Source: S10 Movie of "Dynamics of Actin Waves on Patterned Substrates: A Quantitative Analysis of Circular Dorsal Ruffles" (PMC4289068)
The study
The authors film circular dorsal ruffles (CDRs), actin-based, often ring-like structures that form and travel on the upper side of cells, in mouse NIH 3T3 fibroblasts. They compare naturally shaped cells with cells forced into disk shapes, and ask how the ruffles' behaviour compares with models of actin waves.

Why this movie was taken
It is part of the survey of CDR behaviour on cells of uncontrolled shape. The cells are probably the NIH 3T3 X2 variant, which forms CDRs in serum-containing medium without added growth factor; the caption does not name the line. Single panel, phase contrast, no fluorescent marker; the authors found that CDRs appear dark in phase contrast where actin is most concentrated. Imaging was at 37°C. The printed clock runs from -2.8 to 1.4 min over 87 frames (about 3 s apart, worked out from the clock). Zero is only the first frame used in the paper's figure, not a treatment. Scale bar 25 µm.

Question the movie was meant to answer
When more than one CDR is present on the same cell, how do their wavefronts move, and what happens if they come near each other?

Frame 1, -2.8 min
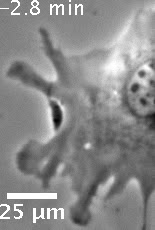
This fibroblast is spread on a flat substrate, thick around its nucleus and thinning into a lamella that ends in several blunt or club-shaped protrusions. The nucleus, with its dark nucleoli, lies at one side of the view, so much of the lamella is available as a surface for waves.

Circular dorsal ruffles form in the upper cortex: in work on other cells, Rac and phosphoinositide signalling drives Arp2/3 to build branched actin, which lifts the membrane into a ridge. The ridge travels because actin assembles at its front and is lost behind it, so the pattern moves rather than a fixed body of filaments. If the cortex behind is left temporarily refractory, as excitable-wave models propose, two meeting fronts should annihilate instead of crossing. If it is switched into a second stable state, as a bistable model proposes, they should fuse into one closed front (PMC5481797). The movie can test whether fronts cross, but may not tell these models apart.

At present the cell shows no clear closed ring. The lamella between nucleus and edge carries only a short, faint dark streak and a mottled darker zone below the nucleus; either could be early or fading ruffle actin, but organelles or uneven thickness would look similar. The very dark, lens-shaped patch at the concave edge between two protrusions is probably thickened or folded margin, and a single frame cannot show whether it is a wave.

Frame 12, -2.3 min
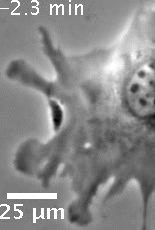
The cell is probably starting ruffles at two sites on its upper cortex. The faint streak between nucleus and edge has darkened and fanned out, in about half a minute, into a wedge roughly 10 µm across; its tip nearest the mottled zone stays almost fixed while its far side broadens away from that zone. Steady growth over many frames, with dark contrast, fits branched actin being nucleated over a spreading patch of membrane, so this streak now looks more like early ruffle than organelles.

A second, shorter dark band has sharpened at the upper border of the mottled zone, then barely moved. It may be a separate ruffle segment or part of the same wave whose connecting stretch is too weak to see. Neither is yet a closed ring, and no fronts have met.

The blunt protrusion below the concave edge pushes out by about a micrometre, probably lamellipodial actin assembly. The lens-shaped patch stays put, which argues against it being a travelling wave.

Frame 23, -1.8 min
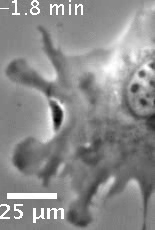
The cell now carries two separate ruffle sites, and the upper one has begun to travel. The leading edge of its dark zone has advanced about 3–4 µm away from the mottled region, toward the base of the upper protrusions, while the older part nearest that region has faded. Gain ahead with loss behind is what an actin wave should show: new branched filaments probably assemble at the front as the network behind is dismantled. The speed, roughly 0.1 µm/s, is somewhat below the 0.18 µm/s typical of CDR fronts in a later study (PMC5481797).

From about -2.1 min, a second patch darkens beside the small bright body in the lower lamella, then widens into a curved band about 10 µm across. This is probably a new ruffle nucleating. The bright body dims as the band grows; it may be a macropinosome left by an earlier ruffle, since these look like bright spots in phase contrast (PMC5481797), or a surface fold.

The short band at the upper border of the mottled zone, which I suggested might be a second ruffle, has weakened without travelling, so this lower site is the better candidate. The two sites remain some 34 µm apart centre to centre, with no encounter yet.

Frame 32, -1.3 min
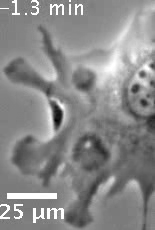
The lower site has opened from a curved band into a closed ring, the first clear circular dorsal ruffle on this cell. Over half a minute it grows from about 12 to 18 µm across, so its rim advances at roughly 0.1 µm/s. The interior lightens as the rim darkens, probably because Arp2/3-driven assembly continues at the outward front while actin is lost behind it. The rim is strongest facing the nucleus, so nucleation is not equal all round.

The upper site rounds into a disc about 12 µm wide with a paler centre. It spreads mainly toward the upper protrusions, while its darkest side, facing the lower ring, hardly moves. It now looks like a small ring forming, rather than the one-way travelling front I described; its old tail continues to fade.

The bright body keeps dimming until about -1.7 min, as the young rim rises around it, then recovers once it lies inside the ring. It keeps its place meanwhile, so the new ridge probably covered it only briefly. The facing rims are still about 20 µm apart.

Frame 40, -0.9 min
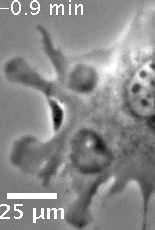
The fibroblast now carries two expanding ruffles, and both are still free of each other. The lower ring widens from about 18 to 21–22 µm, so its rim advances at roughly 0.07 µm/s, somewhat slower than before. Its interior keeps lightening while the rim facing the lower protrusions darkens into a continuous arc, consistent with assembly at the front and actin loss behind.

The nucleus-facing rim behaves differently: its dark band condenses into a thick patch beside the bright body and moves only a little. Branched actin is probably piling up there, or the membrane is folding higher; phase contrast cannot separate these. The thicker, organelle-rich cytoplasm next to it may hinder this part of the front, but that is a guess.

The upper ruffle grows from about 12 to 14 µm, mostly away from the lower ring, and remains a disc that is darkest on the side facing it. The facing rims, now about 18 µm apart, are closing mainly through the lower ring's advance.

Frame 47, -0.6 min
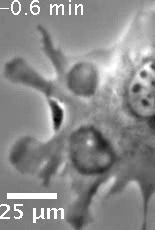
The two ruffles are now closing on each other from both sides. The upper one has released its stalled side: over about 20 s its rim facing the lower ring advances roughly 2 µm (about 0.1 µm/s), while its opposite side gains about 1 µm. As this happens, the dense actin-rich zone on that side spreads into a thin rim and the disc's interior evens out and pales. Accumulated branched actin has probably become a moving front, although a flattening membrane fold would look similar.

The lower ring grows to about 23–25 µm. Its thick nucleus-facing patch thins into a band along the rim and edges outward, so the pile-up was temporary and thicker cytoplasm did not block the front. A paler interior area widens behind it, consistent with actin loss in the wake.

The facing rims are now about 15 µm apart, with undisturbed lamella between them, so annihilation remains untested.

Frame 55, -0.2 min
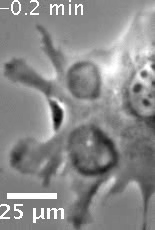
The upper site has now matured from a dark disc into a true ring: over about 24 s its interior pales until a thin rim stands out. Actin is probably being lost behind the front while branched assembly continues at it. The ring grows to about 17 by 20 µm, advancing roughly 1.5–2 µm toward both the lower ruffle and the nucleus, but much less toward the upper protrusions.

The two facing rims begin to weaken together, from about -0.4 min, with some 14 µm of lamella still between them. The upper one loses nearly half its contrast and the lower one about a quarter, while the upper ring's far rim and the lower ring's nucleus-facing rim darken. Part of the upper loss may be its earlier dense zone spreading out, but the shared timing suggests that both arcs draw on one supply, or inhibit each other at a distance.

The lower ring, now about 25 µm across, becomes more lopsided. Its nucleus-facing rim joins the arc above the lower protrusions in one dark, thick band and moves out about 2 µm. The rim toward the concave cell edge stalls and thins, probably because actin loss outpaces assembly there.

The facing rims are about 13 µm apart, and the upper ruffle now contributes most of the approach. This early fading cannot be attributed to collision.

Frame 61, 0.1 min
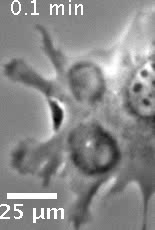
The upper ruffle now drives the approach, while both fronts weaken where they face each other. Over about 18 s the upper ring's lower and nucleus-facing sides each advance 2–2.5 µm (about 0.12–0.14 µm/s), while the sides toward the upper protrusions stay nearly still, so the ring stretches to about 19 by 21 µm. Its facing rim fades step by step until the closed ring has a gap, as the neighbouring nucleus-side corner thickens. The lower ring's facing rim barely moves and keeps fading too, to about half its contrast at -0.6 min. Actin loss has probably overtaken assembly on both arcs, perhaps because activators there are depleted, but a flattening membrane ridge would look similar.

The lower ruffle also begins to turn back on one side. Its nucleus-facing rim still gains 1.5–2 µm, but its rim toward the concave cell edge pulls in by about 1 µm while darkening, and the upper ring's concave-edge side slips inward a little as well. In other cells, CDRs usually reverse as they near the cell edge or the nucleus (PMC5481797). The lower ring's thick band spreads inward toward the bright body and becomes more diffuse, suggesting that actin clearance behind the front lags or that the ridge is folding inward.

About 10 µm still separates the rims, so this opening precedes visible contact and is not evidence of annihilation.

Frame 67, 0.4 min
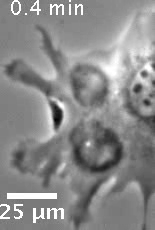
The lower ruffle's reversal now spreads round to its rim facing the lower protrusions. That rim, still dark and actin-rich, retreats about 1–2 µm inward in 18 s, and the concave-edge side pulls in another 1 µm and darkens, while the nucleus-facing side still gains 1–1.5 µm. A front that reverses while staying dense is not simply disassembling, and it moves back over cortex it has just crossed, which a long refractory wake should prevent. In a bistable model of CDRs, expansion and contraction are two distinct, opposing fronts (PMC5481797), so assembly has probably shifted to the inner edge. Contractile closure could look similar, although myosin IIb was not needed for it in other cells (PMC5481797).

The upper ruffle now shifts more than it grows. Its nucleus-facing and lower sides advance about 1.5–2 µm, and its sides toward the upper protrusions pull inward by about 1 µm. Its gap narrows into a faint, nearly closed edge.

The lower ring's rim facing the upper ruffle breaks into weak remnants, with about 7 µm of lamella still between them. This loss precedes visible contact, so it is not collision annihilation, though depletion of a shared, diffusible factor cannot be excluded.

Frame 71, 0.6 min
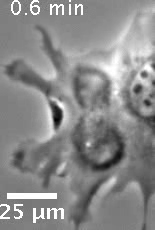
The two ruffles now lie open toward each other, like two facing horseshoes. Over about 12 s, the upper ring's facing rim dissolves while its flanks extend toward the lower ruffle. The lower ring's faint flank on the concave-edge side reaches up to within about 4–5 µm of them. Actin assembly has probably failed where the fronts converge but continues on the flanks. Mutual annihilation would look like this, and no front passes through the other. However, the facing rims weakened before visible contact, so shared depletion of an activator remains possible.

Both rings also keep drifting toward the nucleus: their nucleus-facing sides advance about 1–2 µm while the opposite sides move inward by a similar amount. In the lower ring, the dense patch nearest the upper ruffle thins, and the strongest actin contrast becomes confined to the nucleus-side arc above the lower protrusions. The rim on the concave-edge side fades as it retreats.

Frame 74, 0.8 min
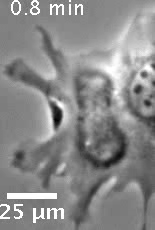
The two ruffles are fusing into one elongated outline, about 50 µm long. In about 9 s, their flanks on the concave-edge side come nearly end to end, with a small dark node at the join and only 2–3 µm of weak contrast beside it. The nucleus-side flanks also converge but remain further apart. Between them lies grainy, pale cortex with no front running through it, so neither wave has passed into the other's territory. Excitable waves behave this way, facing segments cancelling while the surviving flanks link up, but fusion into one closed front is equally what a bistable model of CDRs predicts (PMC5481797), without any refractory cortex. The early weakening of the facing rims still leaves room for shared depletion.

The lower ring's concave-edge side moves inward by up to 2–2.5 µm, and near the bright body it condenses again into a dark, sharp band after its fading. Actin is probably assembling there as the front reverses, although a steepening fold could look similar. The nucleus-facing side still gains about 1 µm, so closure is not uniform.

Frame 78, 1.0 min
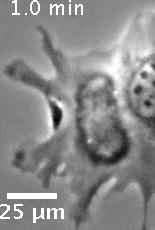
The two ruffles now share a single closed, or nearly closed, outline, so the surviving fronts have joined after their facing rims were lost. Over about 12 s the concave-edge flanks become one continuous dark band that absorbs the node at the join. On the nucleus side the waist bulges outward and straightens, although the link there stays weak and the dark remnant of the upper flank diffuses. Fused fronts should smooth such notches, as a concave stretch of front is fed with activator from both sides; membrane tension could do the same.

The merged ruffle shortens from about 50 to 46 µm: both ends pull in by about 2 µm, and its lower concave-edge flank also retreats while staying dark. The nucleus-facing side still gains 1–1.5 µm, so closure combines with drift toward the nucleus. The bright body shifts inward about 1 µm with the retreating rim; it is probably tied to the membrane or pushed by the ridge.

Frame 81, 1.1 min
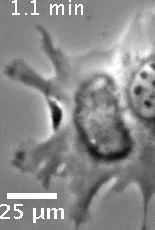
The merged ruffle is now behaving as one wave: it closes from its lower end and its upper shoulder while the site where the two fronts joined still pushes outward. In about 9 s the end near the lower protrusions pulls in by nearly 2 µm (about 0.2 µm/s), as does the lower concave-edge flank, and the upper shoulder on that side rounds off; the upper tip itself hardly moves. The former join instead moves about 1 µm toward the concave edge, erasing the last notch. Curvature-dependent front speed would explain this, with activator draining from strongly curved stretches and pooling in concave ones; membrane tension could act similarly.

The retreating lower band stays very dark and narrows, so actin is probably still assembling at its inner face rather than simply disassembling. The nucleus-facing lower corner gains another 1–1.5 µm, while the nucleus-side link remains weak.

The bright body shifts inward by about 1.5 µm, keeping pace with the adjacent rim, which strengthens the idea that the ridge or membrane carries it.

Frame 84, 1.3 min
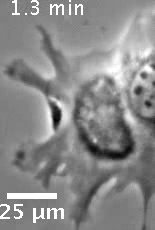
The merged ruffle is becoming polarised: its end near the lower protrusions keeps a dense actin wave while its upper end starts to come apart. In about 9 s the upper rim, especially the shoulder toward the upper protrusions, turns pale and uneven, probably because actin loss there now exceeds assembly. Below it a dark bar sharpens across the interior from the nucleus-side flank, perhaps a fold or a front starting to cut off the upper end. The lower band stays dark and broad, so it is not disassembling uniformly with the rest.

Closure has slowed there: the lower end pulls in by only about 0.5–1 µm, compared with nearly 2 µm before. The nucleus-facing waist instead bulges 1–1.5 µm outward, smoothing that flank although its upper part remains weak. This again suits faster fronts at concave stretches, or membrane tension.

Pale rounded patches and a small dark spot appear inside the ruffle near the former join. In other cells closing CDRs can feed macropinocytosis, but these may simply be membrane folds; no vesicle is seen pinching off. The bright body moves another 1 µm or so inward.

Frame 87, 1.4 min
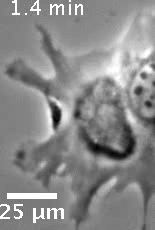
The merged ruffle is breaking up again, as its actin wave retreats into a crescent around the lower end. Over about 9 s the concave-edge flank opens a gap of about 4 µm near the former join. Above it, a short stretch of rim condenses into a dark spot, perhaps a remnant of branched actin or a buckled fold. The upper rim stays patchy and the bar below it persists, so actin loss probably outpaces assembly at that end, perhaps because activator is running low.

The lower band remains dense but moves unevenly: its concave-edge part pulls in by about 1.5 µm and flattens, while the nucleus-side corner holds or gains about 0.5 µm. The bright body dims and barely moves as the band closes up against it, which weakens my idea that the ridge carries it along.

The movie ends before closure. It shows facing fronts disappearing and flanks joining, never crossing. That fits annihilation of excitable waves, but also the fusion of bistable fronts predicted for CDRs (PMC5481797), and the dense, reversing rims fit the second more easily. The loss before visible contact leaves shared depletion possible in either case.

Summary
Circular dorsal ruffles are probably travelling waves of branched actin that raise the upper membrane: actin assembles at the front and is lost behind it. The contrast here shows ridges and dense actin, not molecules.

From -2.8 to -1.8 min, this fibroblast starts two ruffles about 34 µm apart. The lower becomes a ring by -1.3 min; the upper is a dark disc that clears into a ring by about -0.2 min. Both expand at roughly 0.1 µm/s. From about -0.4 min their facing rims weaken together, some 14 µm apart; the upper one opens at 0.1 min and the lower one has broken up by 0.4 min, with lamella still between them. Their flanks join at 0.8–1.0 min into one outline 46–50 µm long. The sides toward the concave cell edge have already begun moving inward by 0.1 min, and the lower ring's protrusion side follows by 0.4 min, still dense. The merged ruffle then shortens while its nucleus-facing side keeps bulging. By 1.4 min its upper rim is patchy, a gap has opened on the concave-edge flank and a dense crescent remains at the lower end. Closure is not seen.

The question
The fronts expand, approach, lose their facing segments and join by their flanks into one ruffle; neither visibly crosses the other. The frames from 0.1 to 1.0 min show this, with the open, facing rims at 0.6 min and the shared outline at 1.0 min. The merged wave then shortens and becomes uneven through 1.4 min.

The movie answers clearly how the wavefronts move and that they merge. It answers only partly why. Loss and reconnection fit annihilation of excitable waves, but also bistable fronts, which in a CDR model fuse on collision and can reverse (PMC5481797); a dense front turning back over cortex it has just crossed sits more easily with the second. The rims weaken before visible contact, so depletion of a shared factor remains possible. This is one encounter, without an actin marker.

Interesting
1. Both facing rims start to fade at about -0.4 min, still about 14 µm apart, while other parts of the rims darken. The ruffles may compete for actin, a diffusible activator or membrane, or inhibition may run ahead of each front. The timing is fairly sure, the cause is not: weak actin could escape phase contrast, and a lone ruffle in a companion movie also opens a gap while it stalls. Image F-actin with a PIP3 or active-Rac reporter, and compare paired with lone ruffles.

2. The ruffles drift toward the nucleus from about -0.1 min: nucleus-facing sides advance while opposite sides retreat. Other CDRs usually reverse near the cell edge or nucleus (PMC5481797), so nearness to the concave edge may trigger the turn; cell thickness or membrane tension could also bias it. The drift is clear, its cause is a guess. Compare many ruffles with height maps, and alter membrane tension.

3. Fusion does not equalise the wave. The lower part, denser beforehand, stays dense as the upper rim breaks up. Local Arp2/3 or activator supply may persist, or the lower ridge may simply be higher. I am moderately sure of the asymmetry. Track Arp2/3 and membrane height together, and test local Rac photoactivation.

